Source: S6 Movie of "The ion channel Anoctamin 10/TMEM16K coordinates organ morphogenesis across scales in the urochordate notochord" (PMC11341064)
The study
The authors knock out Ano10 in the notochord, a rod of 40 cells that becomes a tube, using tissue-specific CRISPR/Cas9. They test whether Ano10 matters for notochord shaping, calcium signalling and the cytoskeleton.

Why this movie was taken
It belongs to a set comparing calcium activity in control, Ano10 CRISPR and re-expression animals. This animal carries the Ano10 CRISPR reagents plus a CRISPR-resistant Ano10 cDNA driven in the notochord by the Brachyury promoter. The same promoter drives the calcium indicator GCaMP8f, which brightens when calcium rises. It is filmed at the late tube-forming stage when notochord cells normally crawl in both directions. Single panel; each frame is a sum projection of a confocal volume of 8 to 10 slices. Intensity is shown in false colour, apparently blue for low and red for high (no colour key is given). The printed clock runs from 0 to 447 s over 180 frames, about 2.5 s apart. Scale bar 30 µm. Orientation is not stated for this movie.

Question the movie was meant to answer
When Ano10 is put back into the notochord of Ano10 CRISPR animals, what calcium activity, if any, do the cells show, where and how often?

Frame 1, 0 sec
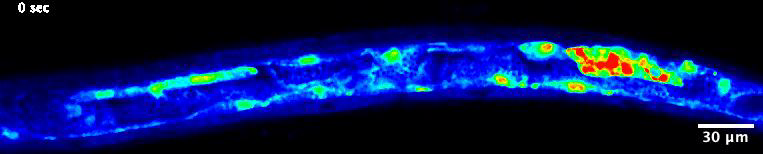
The notochord of this Ciona tail is a rod of 40 cells turning into a tube: in normal development the cells secrete fluid between them, lumen pockets tilt and fuse, and the cells flatten and crawl in both directions along the sheath, like endothelium. The state here fits that late stage. Thin, elongated cells line both flanks of the tail, each thickest at a soma that probably holds the nucleus, and darker stretches between them are probably lumen. Some regions are still bridged by mottled cytoplasm, as in the close-up, so the tube may not be fully continuous, though a summed projection can overlay cells lying above or below the lumen.

Calcium in such cells can rise by release from the ER or entry across the membrane; Ano10, a TMEM16-family protein, could influence either. The test is whether restored Ano10 supports calcium transients in CRISPR animals.

One large, lumpy cell or cluster carries by far the strongest GCaMP8f signal, and one elongated cell toward the other end is moderately bright. A single frame cannot separate high calcium from mosaic inheritance of the electroporated plasmids, a thicker cell body, or a sick, calcium-loaded cell. Only brightening and decay over the coming seconds would establish activity.

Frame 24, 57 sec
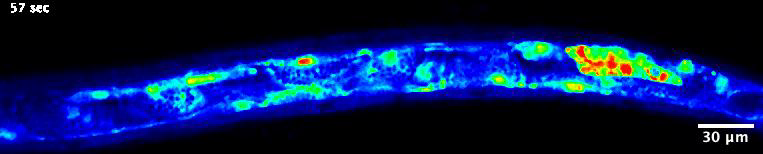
Notochord cells in this re-expression animal fire discrete calcium transients, so the activity that one still frame could not establish is real. A flank cell in mid-tail brightens by 20 s, as does another near the far end. By 30 s a large cell whose soma lies on the opposite flank lights up throughout. It is fading at 37 s and near baseline by 47 s, when a cell some way along peaks; at 57 s that cell is decaying and a more distant one is mildly raised.

Each large rise fills one cell and largely stops at its edges, with no steady sweep along the rod. That suggests release or entry spreading within a cell; whether neighbours trigger one another is unclear. Dark holes in the lit cytoplasm are probably vacuoles or vesicles excluding GCaMP8f.

This corrects my lumen reading: the dim mid-tail stretch is at least partly cytoplasm at low resting calcium. The brightest lumpy cell shows no comparable transient, favouring high expression or chronic calcium loading.

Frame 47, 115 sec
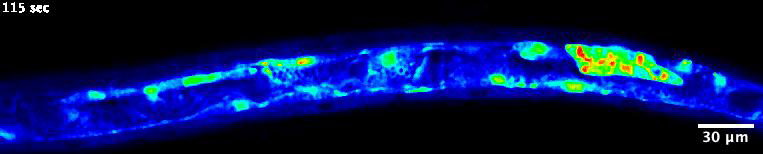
Individual notochord cells keep firing, and at least one fires repeatedly. The vacuole-riddled flank cell that peaked at 47 s is back near rest by about 70 s, fires again at 102–105 s and is decaying at 115 s. That gap of about 55 s suggests its stores or entry pathway recover between events, though two peaks do not establish a rhythm. This time calcium seems to arrive from one end: forked strands beyond the cell flare at 85 s, a small flank tip glows through 100 s, the lacy cytoplasm between lights at 100 s, and the soma, roughly 30 µm along, fills at 102 s. The strands could belong to a neighbour that triggers it.

Processes also lead elsewhere. Toward the end away from the brightest cell, a branching process lights at 77 s, a mesh at 80 s and its soma at 82 s. On the opposite flank a process brightens at its tip from 72 s and along its length by 82 s, while its soma rises only slightly. One soma nearby creeps about 2 µm along the flank, too little to link with any event.

The brightest cell dims slowly, so bleaching could explain it; a brief flare along its border at about 65 s may be an overlapping cell.

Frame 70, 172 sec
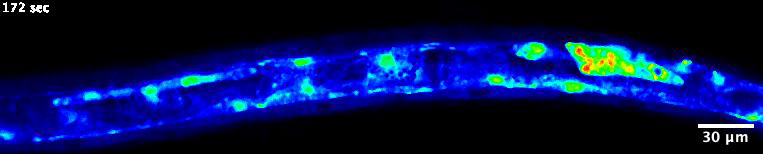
Two notochord cells fire late in this interval, after a quieter stretch in which the vacuole-riddled cell finishes decaying, reaching near rest by about 145 s. From 160 s a cell at the end beyond the brightest cell lights along both flanks of a dark space, probably lumen. The thin side peaks at about 162 s and is near rest by 172 s; the thicker flank opposite peaks at 165 s and is still well above rest at 172 s. Thin cytoplasm, with more membrane per volume, would load and clear calcium faster than a thick cell body. If two cells overlap here, though, the difference would be between cells.

At 172 s a mid-tail soma opposite the vacuole-riddled cell also rises with its processes. It lies roughly 100 µm from the large cell that fired at 30 s, so it is a different cell; the same spot lit at 50 s, when the vacuole-riddled cell fired. The two sites active now are far apart and the cells between stay quiet, again arguing against a wave.

Near the other end a slender flank process becomes clearer from about 152 s. Its tip advances about 3 µm between 125 and 175 s and brightens gradually rather than flaring, so growth is the better reading, with a slow calcium rise possible at its tip.

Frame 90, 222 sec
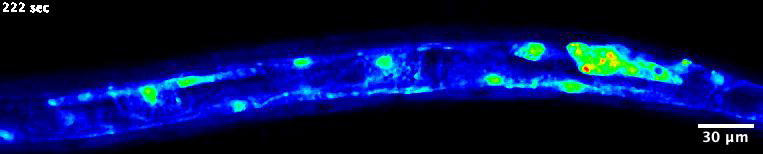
Neighbouring notochord cells fire in succession, yet calcium does not simply cross their shared borders. The mid-tail cell rising at 172 s peaks at about 177 s and is mostly dim by 190 s. Its neighbour on the same flank then brightens first in the process pointing away from it, at 187–190 s, while its own soma is at rest; the soma peaks at 195 s and has nearly recovered by 205 s. This looks like a wave within one cell, crossing roughly 20 µm in 7 s or less. At 202 s the next soma along, on the opposite flank, flares with its vacuole-riddled mesh. Three somata spanning about 85 µm thus fire in order within 25 s, so a diffusible signal passing between cells is possible, as is coincidence.

At 180–185 s the vacuole-riddled cell fires only partially: its tip is hottest and part of its sheet lights, while its soma rises slightly. A soma near the far end also peaks at 180 s, and a thin flank process flares from 205 s, spreading along its length by 210 s. The slow-clearing cell beyond the brightest cell is near rest by 197 s, and most cells rest by 222 s.

A flank soma near the far end has crept about 8 µm since the start, roughly 2 µm/min, while the somata on the opposite side next to it stayed put. This is probably crawling along the sheath.

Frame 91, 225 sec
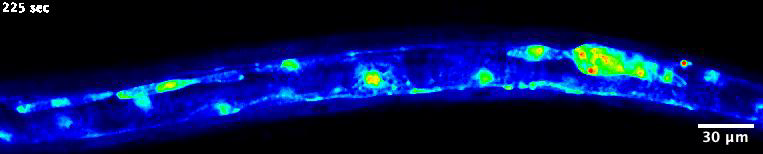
The tail appears to roll about its long axis and slide, so most of this change is probably movement rather than signalling. In one 2.5 s step, several notochord somata shift by roughly 9–13 µm, far too fast for crawling, while the tail's outline barely moves. A muscle twitch is likely, though passive slippage would look similar.

The roll turns a mottled mid-tail cell nearly face-on, showing a compact soma, probably around the nucleus, ringed by lacy cytoplasm full of dark holes. It is the neighbour of the vacuole-riddled cell that has been firing, which stays edge-on along its flank. This corrects my earlier reading: the mottled "bridge" is more likely a flattened cell on the tube wall than cytoplasm blocking the lumen.

That soma, an elongated flank cell and a small spot beyond the brightest cell all look brighter. Because this coincides with the roll, a changed view through the limited volume could explain it. Calcium entry or release triggered by stretch remains possible, and a decay with the tail at rest would favour real transients.

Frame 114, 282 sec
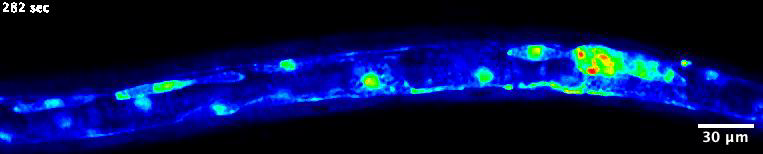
A quiet mid-tail stretch of the notochord fires one large transient, with calcium moving through it rather than rising everywhere at once. At 245–252 s only a thin process on one flank is slightly raised. By 255 s a rounded patch about 10 µm wide and a strip on the opposite flank are lit, and by 260–262 s the patch has dimmed while calcium fills a perforated sheet spanning the tube. This is probably a wave in one flattened, vesicle-rich cell, though two overlapping cells firing in turn would look similar. The sheet is near rest by 272 s, but a small compact spot at its edge clears slightly later, as expected of a thicker compartment.

The small spot raised at 225 s has already dropped at 227 s, before any decay could be followed, so it may reflect the roll itself. The elongated cell and the face-on soma stay bright, so their gain was probably the changed view.

With the tail still, a flank soma near the far end slides about 3 µm while a soma just across the tube stays fixed, which suggests slow crawling.

From about 270 s the flank cytoplasm beside the brightest cell rises gradually. That cell also looks hotter by 282 s, which overlap could explain.

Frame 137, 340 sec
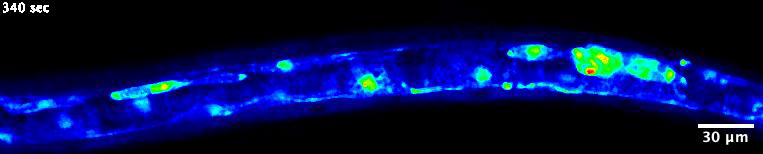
Calcium activity in the notochord continues as brief, local transients, now mostly away from the brightest cell. The flank cytoplasm beside that cell peaks at about 287 s and settles by about 297 s. At 290 s faint lacy strands and a strip on the opposite flank peak first, and at 292 s a rounded soma beneath the elongated cell follows; all are near rest by 300 s. This order suggests one thin cell wrapping around the tube with its processes leading, though two cells firing in turn is possible. It is probably the soma that flared at 82 and 202 s. The elongated cell overlying it changes little, again showing poor spread between cells.

Further along, the slender, beaded flank process that lit near 80 and 190 s brightens again at 302–310 s, while its soma rises only slightly. At 320 s a mottled patch reaching across the tube beside that soma flares, quiet again by 330 s. That is either process-first spread, slower than the earlier wave, or successive events in neighbours.

The elongated cell's soma brightens by only about a tenth by 340 s, so this is not yet a clear transient. Its end facing away from mid-tail has advanced about 3 µm since the roll while the other end stayed put, so the cell is lengthening, probably by crawling.

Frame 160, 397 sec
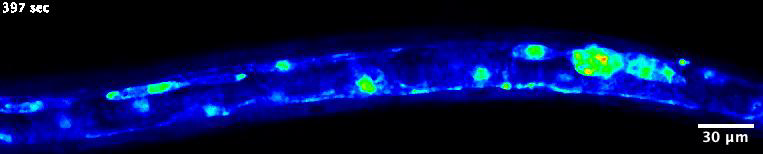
Restored notochord cells can replay the same calcium sequence. The mid-tail site that fired at 255 s fires again at 355–357 s, a flank strip leading and a smooth, rounded soma following within one frame. By 367 s both have dropped, and at 370–372 s an adjacent perforated sheet, thin strands across the tube and a compact flank spot rise; all are near rest by 387 s. The soma-then-sheet order repeats, but the delay has grown from about 7 s to about 15 s. My single-cell wave now looks less secure: a thick soma clearing before a thin sheet, after a variable pause, fits two neighbours better, the first probably triggering the second.

The elongated cell's slight rise has subsided by 355 s, and its slender process toward mid-tail begins to fire at 365 s. At 370 s the process is brightest at its far tip, roughly double its resting signal, while the soma rises by only about a quarter, so release or entry may be local to the protrusion, unless it belongs to an abutting neighbour.

Lacy cytoplasm around a soma at the far end flares at 345 s, and beside another soma at 350 s. The flank process that lit at 305 s glows weakly again at its tip at 387 s.

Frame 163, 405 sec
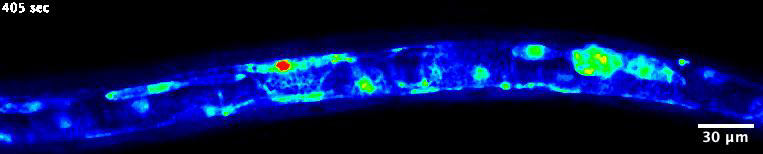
A mid-tail notochord cell fires one of the strongest transients so far, and its calcium spreads across the tube rather than rising everywhere at once. By position and its hole-riddled sheet it is probably the cell that fired at 47 and 105 s. At 400 s its flank soma and one adjoining process light up. By 402 s calcium has filled a sheet riddled with dark holes, probably vesicles or vacuoles, reached a strip on the opposite flank and run along the other process, roughly 20 µm in 2.5 s or less. By 405 s the sheet and strip are dimming while the soma stays hot, as expected of a thick compartment around the nucleus, though its signal is at the top of the display scale. One cell wrapping the lumen is the simplest reading.

A second, weaker event crosses the tube farther along: a flank patch leads at 402 s, then the central mesh and opposite-flank spot peak by 405 s. This is the sheet that followed the rounded soma at 262 and 372 s, but now that soma stays at rest. The sheet can therefore fire alone, which favours two separate cells there. The bright soma between the two active sites hardly changes, so simple cell-to-cell spread is unsupported, though a diffusible trigger or coincidence remains possible. A flank spot and thin strand on the first cell's other side begin rising at 405 s.

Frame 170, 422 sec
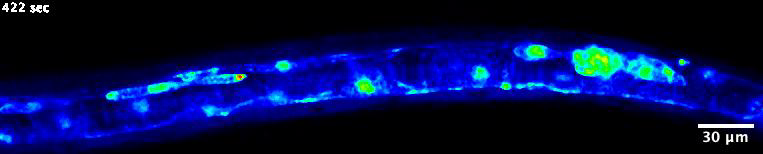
A notochord cell on the flank opposite the one that fired at 400 s now carries an end-to-end calcium wave. The flank spot rising at 405 s proves to be its far tip: that process is brightest at 407 s, the soma is filling at 410 s, and by 415 s the soma and a thin process beyond it peak, roughly 45 µm in about 10 s. Both decay by 422 s. The wave enters from the end away from the first cell, so calcium probably did not simply cross their border, though the late process could belong to an overlapping cell.

The first cell's sheet is almost clear by 407 s and its soma nears rest by 410 s, supporting slower clearance from thick compartments.

From 415 s the elongated cell's slender process fires again, brightest at its tip by 422 s, while the soma barely responds. This repeat of the 370 s event suggests a recurrent local source in the protrusion, or an abutting cell. Three nearby sites firing in turn suggests local triggering, but coincidence remains possible.

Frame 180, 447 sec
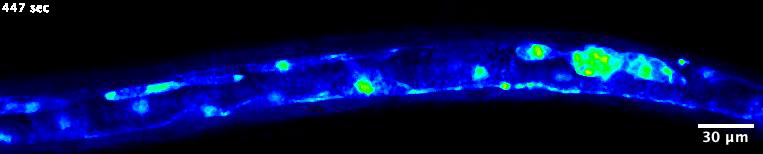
The slender process of the elongated notochord cell clears its calcium over about 15 s, from the thinnest parts first. Its upper, lacy branch fades by 427 s and is nearly gone by 430 s, as the main shaft dims; the far tip stays hottest throughout and nears its low point around 440 s. The soma again barely changes. A lingering tip fits the local source proposed earlier, with pumps returning calcium to the ER or outside, though a thicker tip would also clear late. The tip brightens slightly at 447 s while the shaft stays dark, but the recording ends before this can be called a new event.

Elsewhere most somata hold steady, and no large transient starts.

Over the whole movie, notochord cells carrying the Ano10 cDNA fire repeated, scattered transients, some seemingly spreading within single cells and several recurring at the same site. Whether this is full rescue needs the control and CRISPR movies, and mosaic knockout could leave some cells unedited.

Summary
Ciona notochord cells at this stage are flattened, often vesicle-rich cells with long processes lining a forming tube. In this re-expression animal they rest at low calcium and fire brief transients, typically clearing in about 10–20 s. Events begin at about 15 s and recur to 425 s, with quiet spells around 215–245 s and at the end. Most fill one cell or process and stop near its border. No wave sweeps the rod, though neighbours sometimes fire in turn (177, 195 and 202 s, over about 85 µm).

Within cells, calcium often starts in a process and then fills the soma (about 100–102, 187–195 and 290–292 s), crossing roughly 45 µm in 10 s at 405–415 s. Thin cytoplasm usually clears before thick somata, as faster exchange across more membrane per volume would predict. Sites repeat: the vacuole-riddled cell at 47, 105, partially at 182 and probably 400 s; a mid-tail sheet at 262, 372 and 405 s; one flank process near 80, 190, 305 and weakly at 387 s; and the elongated cell's slender process near 370 and 422 s. The tail rolled at 225 s, so brightness changes there are unreliable.

Some cells also crawl slowly. A far-end flank soma moves about 2–3 µm/min while a soma across the tube stays fixed, and the elongated cell extends one end by about 6 µm while its other end holds. The clear movers go the same way, so crawling in both directions is not shown.

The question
Yes: cells show calcium activity when Ano10 is put back. Roughly 25 transients occur in 447 s, scattered along the tail in somata, processes and sheets on the tube wall. Returns to the same site mostly came after about 30–120 s, without an established rhythm. The clearest evidence is at 30, 47, 105, 177–202, 255–262, 355–372 and 400–422 s.

Counted by the same rules over a similar time, the companion control movie shows about 26–33 events and the Ano10 CRISPR movie only one or two, so this animal resembles the control. That supports rescue, but each condition is one animal, displays may be scaled differently, and mosaic editing could leave unedited cells firing. The CRISPR notochord is also broken into clumps, so lost calcium activity and lost tube shape cannot be separated here.

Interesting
1. Calcium can begin in, or stay confined to, protrusions (72–82, 187–190, 370, 405–422 s). One repeatedly firing process belongs to a cell whose soma was moving in the direction it points. However, the elongated cell fires at the end that does not advance. Processes may hold local entry or release sites that help guide crawling. Moderately sure of the order, unsure of cell boundaries and of any link to movement. Test: pair GCaMP with a mosaic membrane marker, image faster and longer, relate flares to tip advance, and compare calcium-free seawater with ER store depletion.

2. The mid-tail site replayed a soma-then-sheet sequence at 255–262 and 357–372 s, with delays of about 7 and 15 s, but the sheet fired without that soma at 402–407 s. Two neighbours, one sometimes triggering the other, now fit better than one ordered wave. Fairly sure of the sequence, unsure of the mechanism. Test: label single cells, uncage calcium in the first compartment, and block gap junctions or extracellular ATP signalling.

3. The brightest cell or cluster never clearly fired and dimmed steadily. It could carry excess indicator that buffers calcium, be chronically calcium-loaded, or be near saturation. Low confidence, since bleaching and the roll contribute. Test: co-express a calcium-insensitive fluorophore for ratio imaging and add a viability dye.

